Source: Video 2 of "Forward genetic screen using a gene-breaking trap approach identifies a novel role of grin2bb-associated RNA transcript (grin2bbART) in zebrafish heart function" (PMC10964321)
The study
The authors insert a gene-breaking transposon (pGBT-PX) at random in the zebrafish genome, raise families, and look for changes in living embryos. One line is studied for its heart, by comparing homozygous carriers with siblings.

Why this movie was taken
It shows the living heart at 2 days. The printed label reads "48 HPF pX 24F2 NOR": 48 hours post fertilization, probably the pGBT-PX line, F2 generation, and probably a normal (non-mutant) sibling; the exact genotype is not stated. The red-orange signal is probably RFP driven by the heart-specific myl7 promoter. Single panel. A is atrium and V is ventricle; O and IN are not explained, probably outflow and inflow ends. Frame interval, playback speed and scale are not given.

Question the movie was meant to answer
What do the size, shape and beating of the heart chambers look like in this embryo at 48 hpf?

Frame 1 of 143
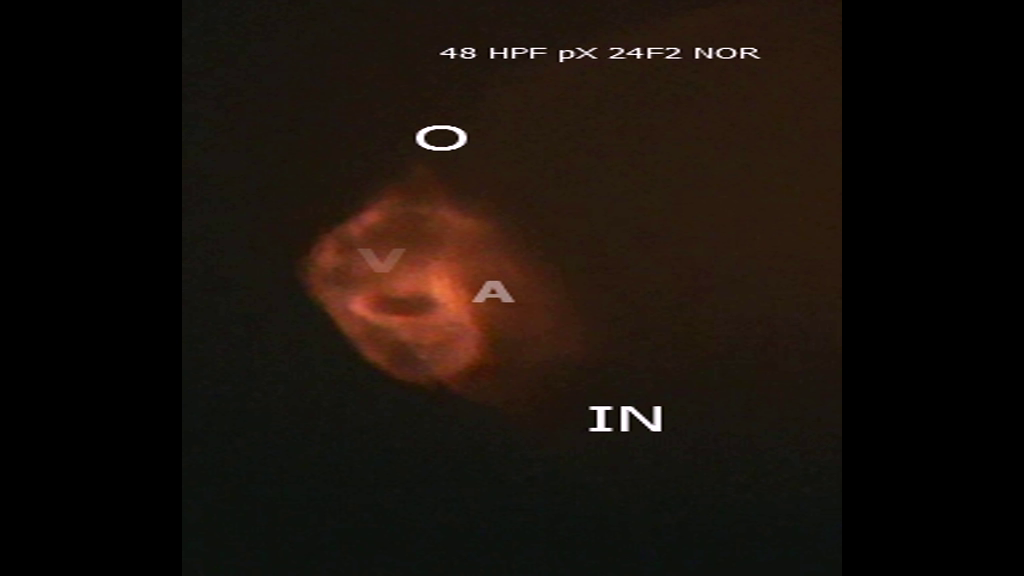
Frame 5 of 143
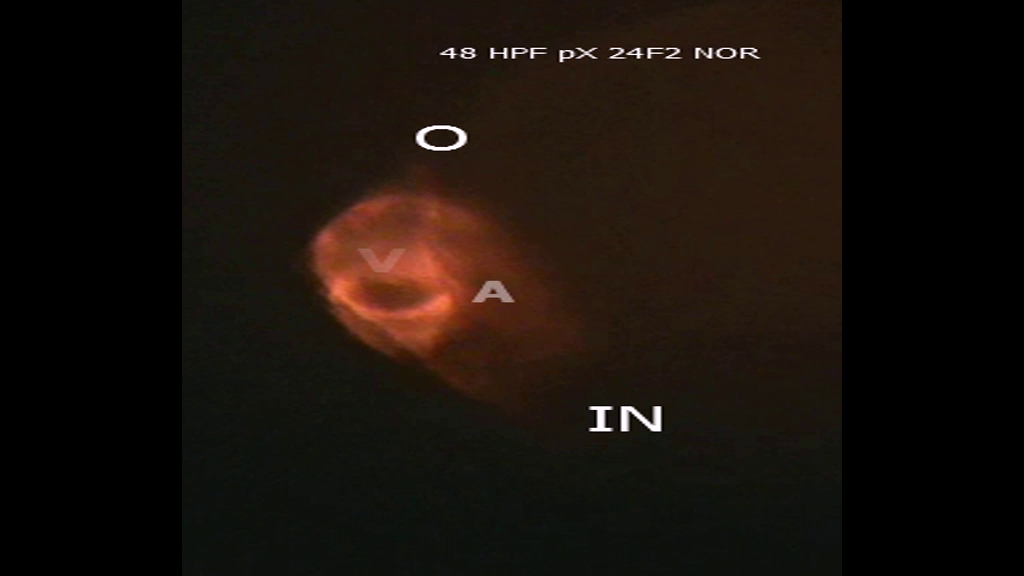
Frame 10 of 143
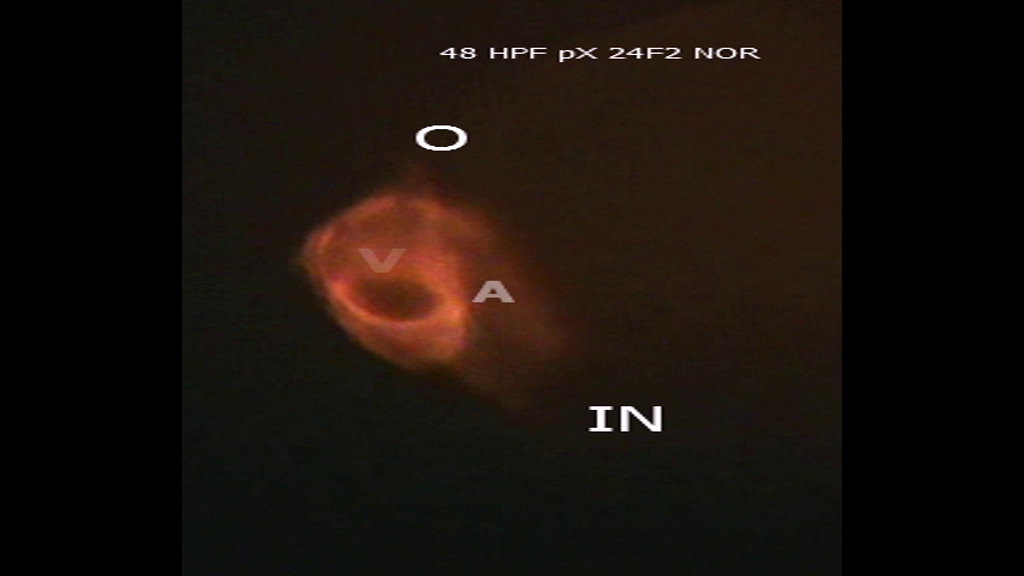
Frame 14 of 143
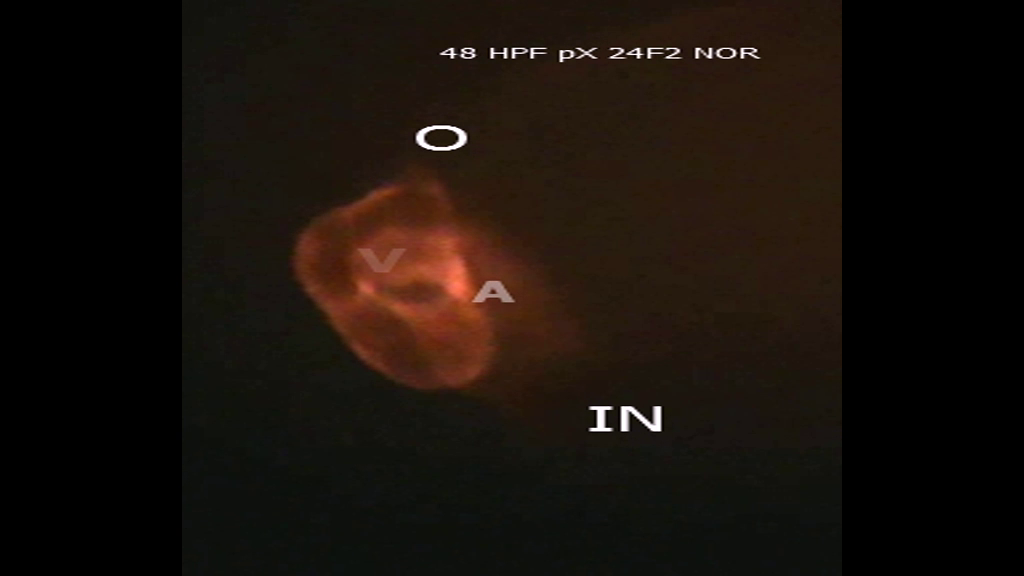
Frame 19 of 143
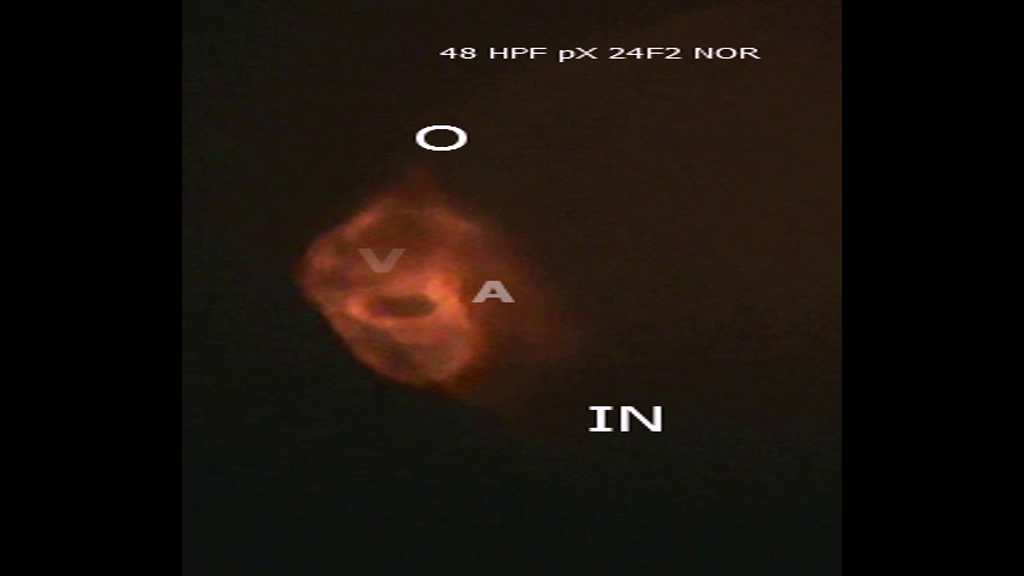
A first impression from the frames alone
The dark oval opens during ventricular contraction, peaks with atrial narrowing, then collapses abruptly. Seen: the oval is a slit near fullest ventricular filling (frames 17, 53, 106), opens gradually as the ventricle shrinks (21, 25, 41, 78), is largest as the atrium narrows (10, 29, 47, 65, 83, 118) and is small again when the lobes balloon (13-14, 49, 86, 122). This is the reverse of a simple ventricular lumen, on every beat. Inference: the sharp peak suits an atrioventricular canal seen end-on, forced open by atrial ejection. The slow opening in systole suits either a canal that is not shut, which could permit backflow before leaflets form, or a gap at the inner bend pinched by the swelling lobes. The two readings carry very different functional meaning.

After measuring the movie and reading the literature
Heart opening shuts at filling, then slowly reopens
In two-day-old zebrafish hearts, a dark oval where the two chambers appear to join closes when the ventricle is fullest, reopens gradually (in two of three recordings partly while the ventricle is still squeezing), and is widest just as the atrium pushes blood forward; it is probably the valveless canal between the chambers seen end-on, though no blood or inner lining was imaged.

What cannot be tested comes first: these movies show only blurred heart muscle, so whether the oval carries blood, and whether blood leaks back, is unknown.

At 48 hours the zebrafish heart has two chambers and no valve leaflets between them. In this myl7-labelled heart a dark, bright-rimmed oval lies at the junction. The first reader saw it open while the ventricle shrank. The pixels confirm this on 7 of 7 beats: from 795-956 px at its smallest, 0-3 frames after fullest ventricle, the oval gains 581-903 px by smallest ventricle, then peaks at 2379-2625 px. A separate height measure gives the same order on 7 of 7. The wording needs narrowing. Only 36-56% of the opening is done by smallest ventricle; several beats then pause; the final jump comes with refilling. The oval's inverse follows the ventricle by about three frames rather than mirroring it. Atrial narrowing itself was too dim to measure well.

Video4, probably a mutant, repeats the sequence on 6 of 6 beats, with 21-48% of the opening done by smallest ventricle. Video3, a normal heart from the other side, repeats the closure and late peak on 11 of 11, but opening during contraction is slight (median 18%, within contour noise); most comes after emptying. So closing and peak repeat in three movies, early reopening clearly in two.

A plain lobe-pinch predicts the peak at smallest ventricle; instead it falls when the outline is 48-73% refilled, 7 of 7. A plain lumen should shrink with contraction; in the main movie the oval nearly doubles. Yet in Video4's pauses oval and ventricle grow together, and pause length does not reliably predict oval size, so neither rival is excluded. I favour the canal seen end-on at about 62%, with the inner-bend gap at 20% and lumen at 13%.

The source paper uses these movies only for enlargement; the passages and figures I opened do not describe the oval. The nearest paper opened reports red cells passing back through the canal between ventricular and atrial contractions at this age, and another gives retrograde flow over 30% of the cycle. The oval's open window fits that. What may be new is only the frame-by-frame trace of the muscular ring, and Scherz 2008, which I could not open, may already contain it. This is a real, repeatable but modest view of a canal already known to leak.

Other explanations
1. Gap at the inner bend, not a lumen, pinched by swelling lobes (about 20%). For: lies between the lobes; smallest within 0-3 frames of fullest ventricle, 7 of 7. Against: a simple pinch predicts the peak at smallest ventricle, but the peak comes when the silhouette is 48-73% refilled, 7 of 7, and the inverse fit is best at 3 frames' delay. Not excluded: atrial motion may stretch the gap.
2. Ventricular lumen inside a thick contracted wall (about 13%, raised). For: in Video4 the oval merges into the filling ventricle and grows with the silhouette in the pause; in Video3 it grows mainly after emptying; peaks occur while the ventricle refills. Against: in the main movie it gains 581-903 px while the silhouette falls about 18%, 7 of 7, and its minimum sits beside separate dark lobes (frames 13-17).
3. Tilt or focus change of the ring during the beat as the whole cause (about 5%). Against: same closing and peak phase from opposite sides. It may well distort the sizes. Brightness scaling and repeated frames are excluded as whole causes.

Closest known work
Nearest: PMC5769631, passages opened. At 36-48 hpf red cells pass from ventricle to atrium through the valveless canal between ventricular and atrial contractions. Same stage, place and time window; it images flow and endocardium.
PMC2773122, passages opened: retrograde flow takes >30% of the cycle at 48 hpf; canal diameter measured every ten frames only to compute shear. Note against a simple reading of the mutant: slowing the heart by 30% with lidocaine REDUCED retrograde fraction by up to 60%.
PMC3751826, passages opened: canal backflow in ventricular systole at 20-30 hpf, diminishing at 40-50 hpf.
PMC8794269, passages opened: leaflet open in atrial contraction, closed in atrial filling, at 72 hpf.
Left as new: a frame-by-frame trace of the apparent myl7 ring against ventricular outline. Scherz et al. 2008 (cited by both first papers) could not be opened and may already show canal closure, so even this is uncertain.

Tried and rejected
Atrial area and lower edge: weak, inconsistent traces because the atrium is dim and blurred. First Video3 height measure: noisy, replaced by a ray outline, which is still ragged. A 90-level ventricular threshold breaks up when the wall thins. Oval centre brightness as a lumen test: uninformative, 91-98 in all phases. Pause length against oval size in Video4: not significant. My earlier wording that the oval leads the ventricle in the correlation was wrong; it follows by about 3 frames. My earlier suggestion that the slow mutant's canal stands open and leaks was dropped: not tested, and lidocaine slowing lowers retrograde fraction in PMC2773122. No beats per minute, micrometres or flow direction were derived.

